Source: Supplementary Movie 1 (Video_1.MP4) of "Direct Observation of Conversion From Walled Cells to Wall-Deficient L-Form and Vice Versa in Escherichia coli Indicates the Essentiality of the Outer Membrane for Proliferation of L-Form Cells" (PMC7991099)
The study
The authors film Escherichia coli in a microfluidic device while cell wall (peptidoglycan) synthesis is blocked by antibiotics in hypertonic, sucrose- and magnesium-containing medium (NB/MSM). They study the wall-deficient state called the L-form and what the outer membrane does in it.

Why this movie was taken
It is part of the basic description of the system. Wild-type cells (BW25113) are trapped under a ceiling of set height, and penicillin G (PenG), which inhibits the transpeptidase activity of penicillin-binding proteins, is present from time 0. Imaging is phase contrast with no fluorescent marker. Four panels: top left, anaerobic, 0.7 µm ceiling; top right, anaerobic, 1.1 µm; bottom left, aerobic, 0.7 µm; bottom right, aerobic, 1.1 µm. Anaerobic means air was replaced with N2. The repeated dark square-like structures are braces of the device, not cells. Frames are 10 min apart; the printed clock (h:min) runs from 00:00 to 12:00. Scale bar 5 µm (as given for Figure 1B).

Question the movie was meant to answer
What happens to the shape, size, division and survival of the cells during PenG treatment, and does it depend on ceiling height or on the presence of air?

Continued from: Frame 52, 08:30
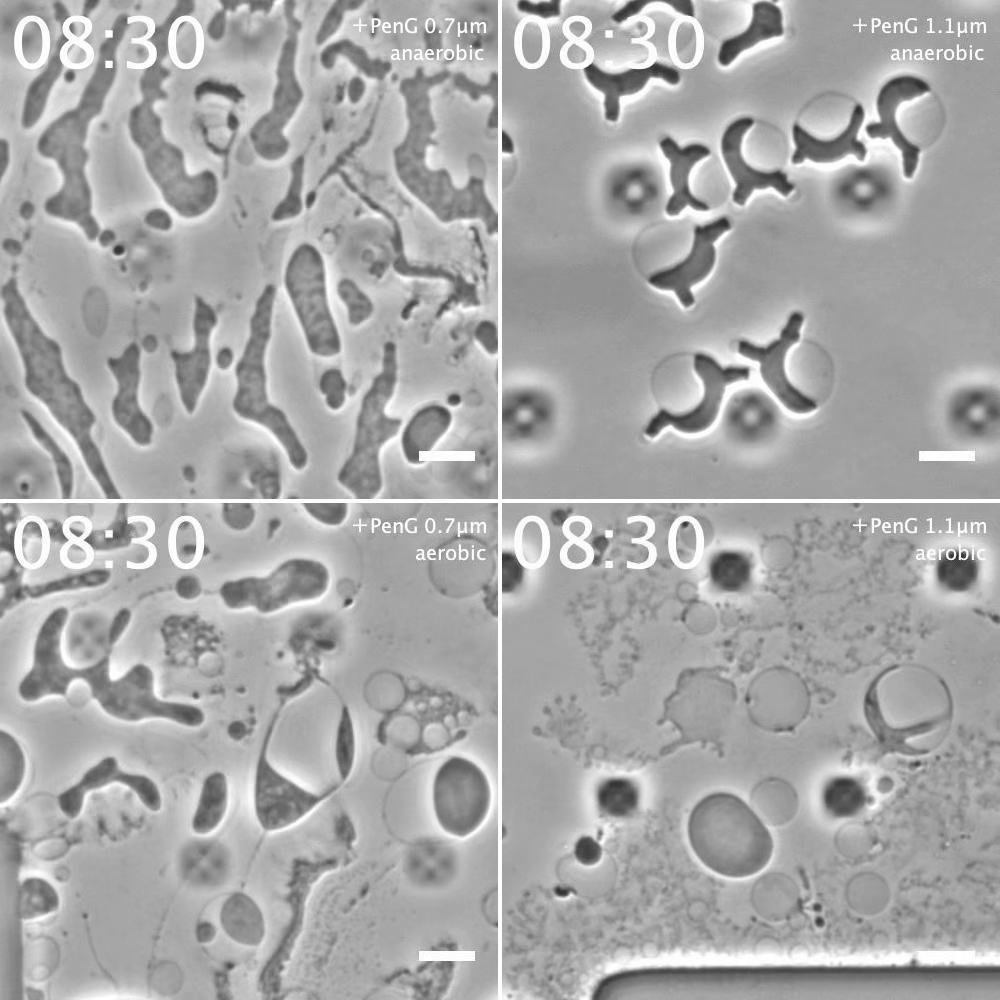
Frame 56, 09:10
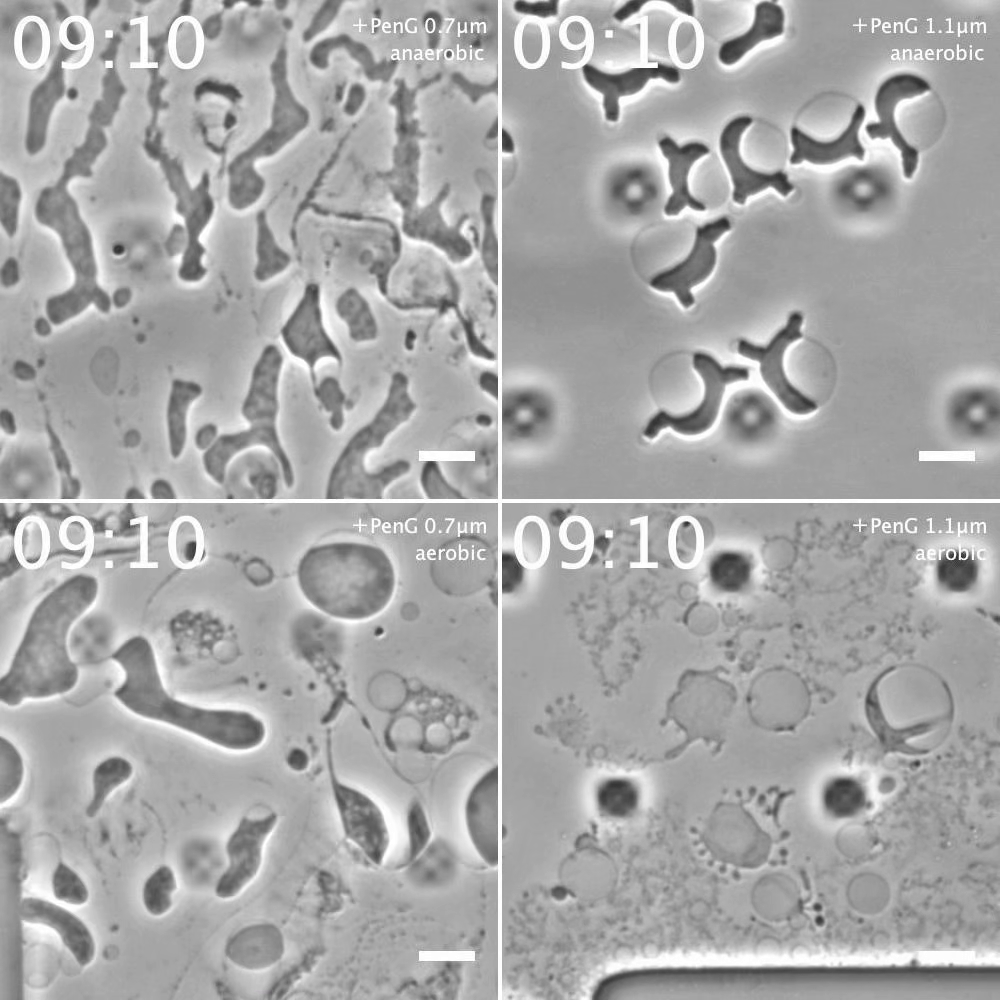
Wall-deficient cells still multiply by breaking, but in the taller aerobic space survival has nearly run out. Under 0.7 µm with air, the bent cell separates into three dense fragments by 08:40, all still dense at 09:10, while an earlier fragment lengthens from about 5.5 to 8.5 µm, probably through growth plus drag. The cell around the brace becomes two bodies bridged by a pale bleb, so its cytoplasm has probably divided inside shared outer membrane.

The branched cell's shed upper arm darkens and scallops around a new cavity at 08:40–08:50, then smooths into a paler oval about 8 µm wide by 09:10. This repeats the earlier recovery, consistent with water leaving and re-entering, though it may be as brief.

Under 1.1 µm, the slowly shrinking bean, intact at 08:40, is a beaded ghost by 08:50. Its adjacent bleb is still round then but collapses by 09:00, so outer membrane can outlast the cytoplasm only briefly.

Without air, low-ceiling cells narrow into jagged strands and the recoiled sausage becomes angular, so its relaxation was temporary. Another forks around a brace. Taller-ceiling anaerobic cells remain dense around blebs now about 5.5 µm across.

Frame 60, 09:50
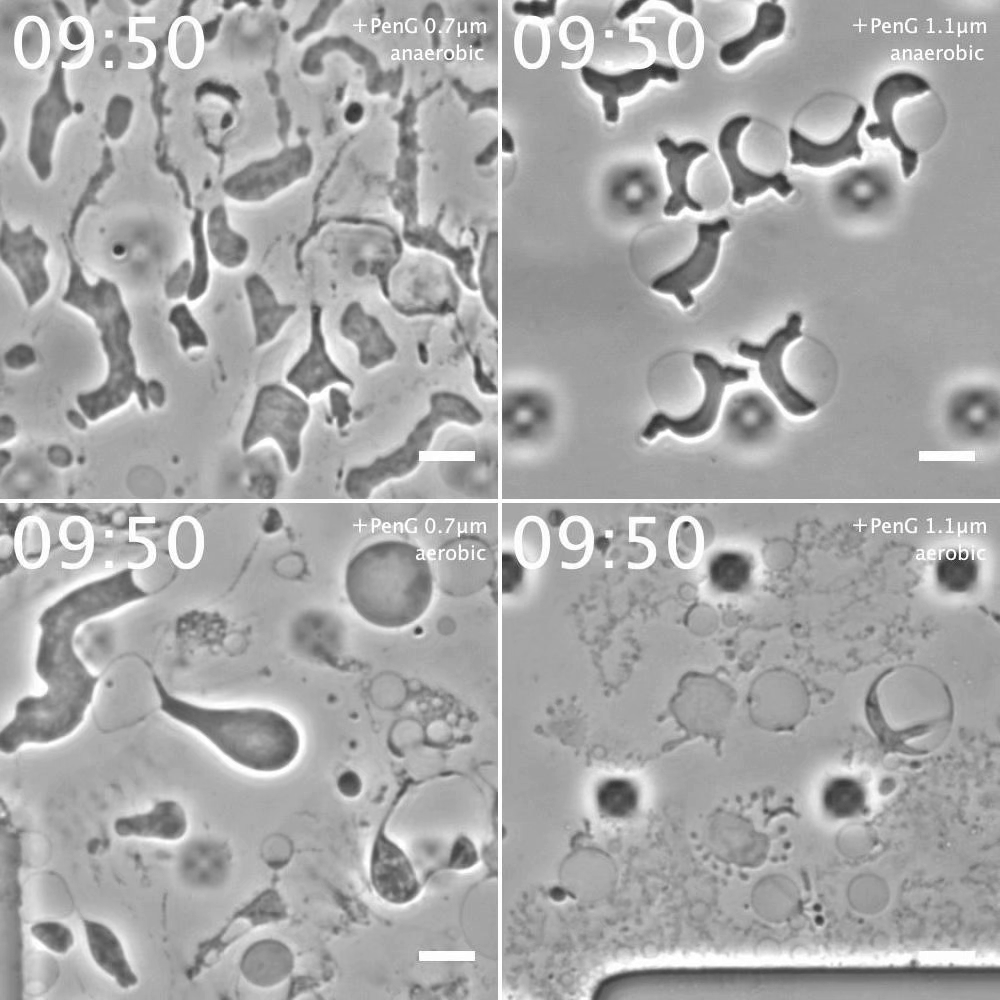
The soft cells without air keep dividing under the low ceiling by drawing out and snapping. Beside one brace, a cell notched by a pale cap at 09:20 narrows above it and is two phase-dark pieces by 09:40, and a larger neighbour separates likewise by 09:50. The cell forked around a brace shortens into a broad body with a concave end, probably recoiling once drag eased.

Under 0.7 µm with air, the large oval rounds into a near-sphere roughly 8 µm wide and stays dense, so its recovery has lasted at least 40 minutes. The lengthening fragment instead becomes jagged by 09:30 and a pale, perforated ghost by 09:40, so its extension was probably stretching more than growth. Of the two bodies sharing a bleb, one becomes a thin-necked teardrop and the other a long, lumpy filament with a new cap.

Under 1.1 µm, anaerobic cells remain dense, whole crescents around large blebs, while the aerobic field shows essentially only remnants and vesicles.

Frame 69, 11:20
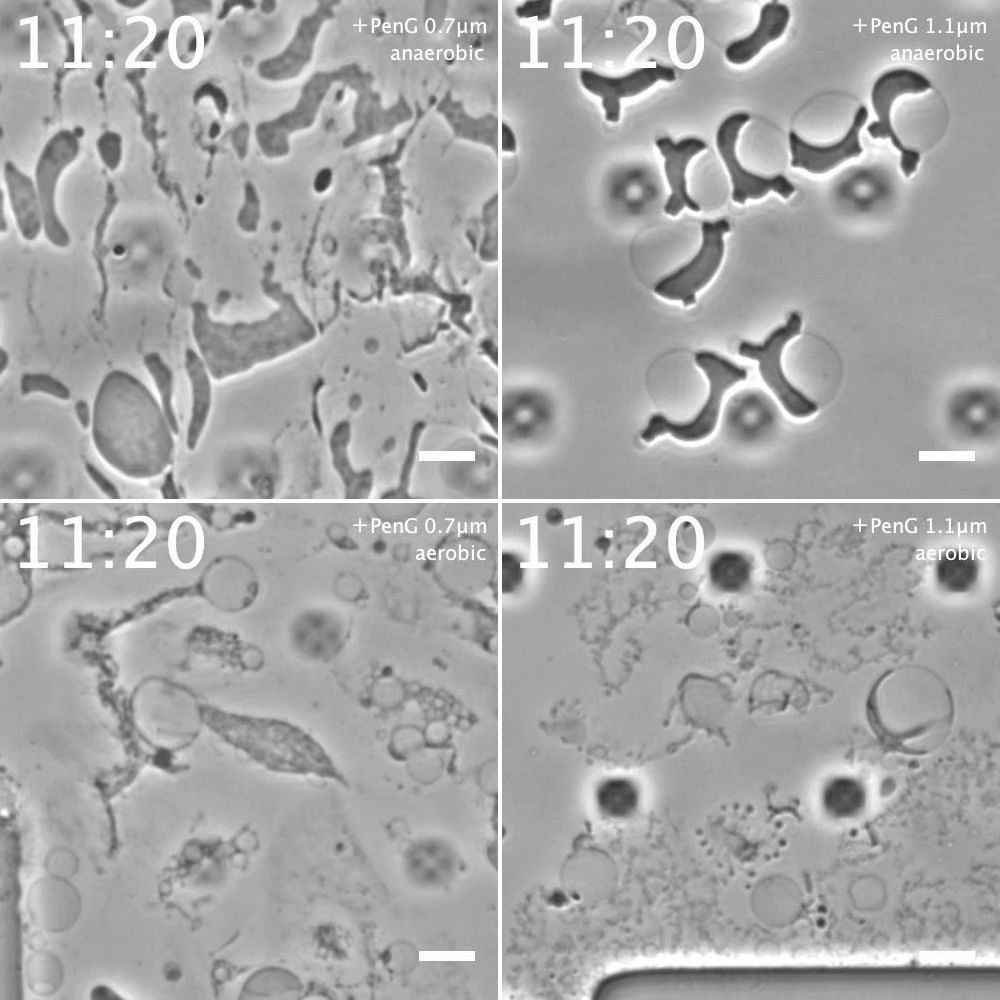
In air, even the longest-lived wall-deficient cells now die. Under 0.7 µm, the teardrop, the lumpy filament and the near-sphere are still dense at 10:00. By 10:10 the first two are pale and granular, and the near-sphere has contracted to a ragged, spiky remnant. Losing all three within ten minutes suggests a shared trigger, though the bleb between the first two stays round. The near-sphere's recovery was thus temporary too. A few dense bodies remain at the margins, and most have left view or lysed by 11:20. Under 1.1 µm, old vesicles crumple without nearby living cells, a passive decay.

Without air, low-ceiling cells still reshape and probably grow. A long lumpy cell smooths by 10:20 and rounds into an oval about 7 by 10 µm by 10:40, lasting to 11:20, consistent with membrane tension winning once drag eases. Another broadens from about 8 to 11 µm while advancing; its ragged trailing edge suggests adhesion or drag. A star-shaped cell meanwhile collapses to a strand. Taller-ceiling cells stay intact around their large blebs with almost no cytoplasmic growth, so survival there need not mean proliferation.

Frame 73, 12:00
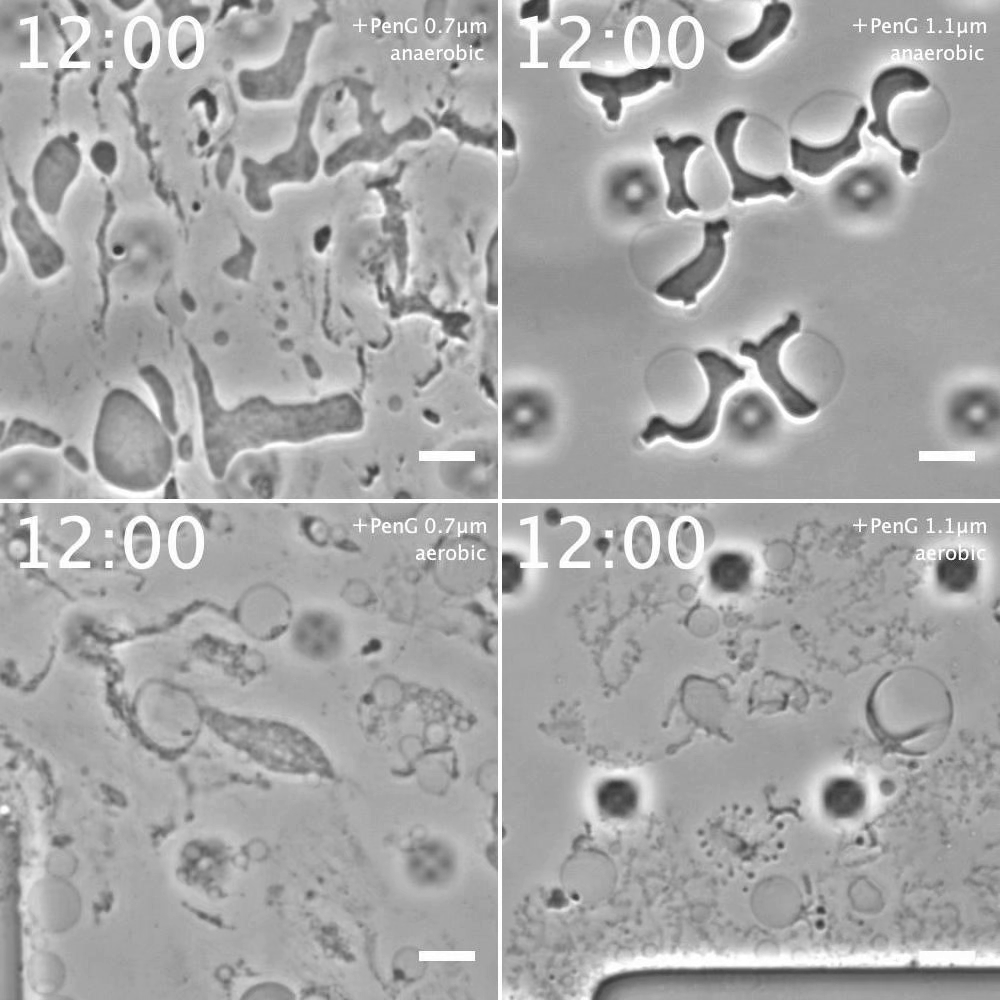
Without air, the low-ceiling cells still reshape and shed pieces, so 12 hours of PenG have not eliminated them. The advancing sheet spreads into a thin trailing arm and a broad limb, spanning about 12 to 15 µm, and its ragged rear edge smooths. Its rear tail thins and detaches by 11:50, leaving a small phase-dark body nearby: probably drag-driven scission with resealing, though whether so small a piece can grow is unknown. A curved neighbour shortens from about 10 to 7 µm while widening, probably recoiling as tension eased. The large oval barely changes, so rounding is at least temporarily stable.

Anaerobic cells under 1.1 µm remain dense crescents around their outer-membrane blebs, surviving without visible division. In air, neither ceiling now shows a clearly living cell; granular remnants drift and one vesicle crumples. In these fields, survival therefore tracks absence of air, consistent with oxidative damage but not proof of it, while the low ceiling favours spreading and fragmentation.

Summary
PenG uncouples growth from crosslinked wall synthesis. Short rods (00:00) elongated; a nearly finished septum still parted (00:20), but younger constrictions stalled. From about 01:30–01:40 the midcell wall yielded, and growth moved into wall-poor bulges, leaving the rod halves as narrow arms (04:30). Sucrose and magnesium probably let these bodies survive without turgor-bearing wall. The outer membrane then separated from the cytoplasmic membrane, forming pale blebs of probably expanded periplasm.

With air, bodies reached nearly 12 µm across (06:00). Many folded around cavities continuous with the blebs, fragmented without visible septa, contracted, or lysed. From about 05:30 deaths accumulated. The tall aerobic field held essentially only remnants by 09:50, and the low one lost its last large central cells between 10:00 and 10:10.

Without air, low-ceiling cells spread, stretched and snapped, with scattered deaths but dense survivors at 12:00. Tall-ceiling cells bulged early, then added cytoplasm only slowly, while their blebs widened steadily and the cytoplasm became crescents.

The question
The movie answers partly. Shape changes clearly: rods (00:00) become bulged, wall-deficient bodies in every panel (04:30). Size depends on conditions: aerobic cells enlarge under both ceilings (06:00), but without air only low-ceiling bodies enlarge substantially; under 1.1 µm it is mainly the blebs that grow. Binary fission fails beyond septa nearly complete at the start. Irregular fragmentation occurs in air and under the low anaerobic ceiling, but not visibly under 1.1 µm without air (06:00, 08:30, 12:00). Whether fragments proliferate is unresolved here, because cells drift and few are followed. In a companion movie, a 0.7 µm field regrew a dense colony of small cells after PenG was removed, so some low-ceiling bodies can stay viable; its gas is not labelled. Survival tracks absence of air: dense anaerobic cells remain at 12:00, while aerobic fields show almost entirely remnants. That agrees with E. coli L-forms growing better without oxygen or with a radical scavenger (PMC4510147). One field per condition, without replicates, cannot establish cause or rates.

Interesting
1. The blebs extend inward as keyhole cavities (05:40–06:00), and the surrounding cytoplasm can break into dense pieces (06:30). Periplasmic infolding may therefore create "vacuoles" and drive division. I am fairly confident of the continuity, less of the mechanism. Periplasmic and inner-membrane reporters, combined with FtsZ depletion, would test it.

2. Anaerobic cells under 1.1 µm widen their blebs from about 3.4 to 6 µm across while their cytoplasm gains only about 10–40% in area (04:30–12:00). Fluid entry or outer-membrane expansion may outlast cytoplasmic growth, perhaps under energy limitation. The mismatch is clear; the cause is a guess. Adding glucose or nitrate, labelling new lipopolysaccharide and restoring air would help separate these explanations.

3. Some aerobic cells darken and scallop, then smooth and pale before eventual lysis (06:30–07:30; 08:40–10:10). Water loss and re-entry after failing ion control could explain this. I am moderately sure the contraction is real, but unsure of the cause. Membrane-potential dyes, cytoplasmic GFP, potassium sensors and oxidant scavengers could be compared with and without air.

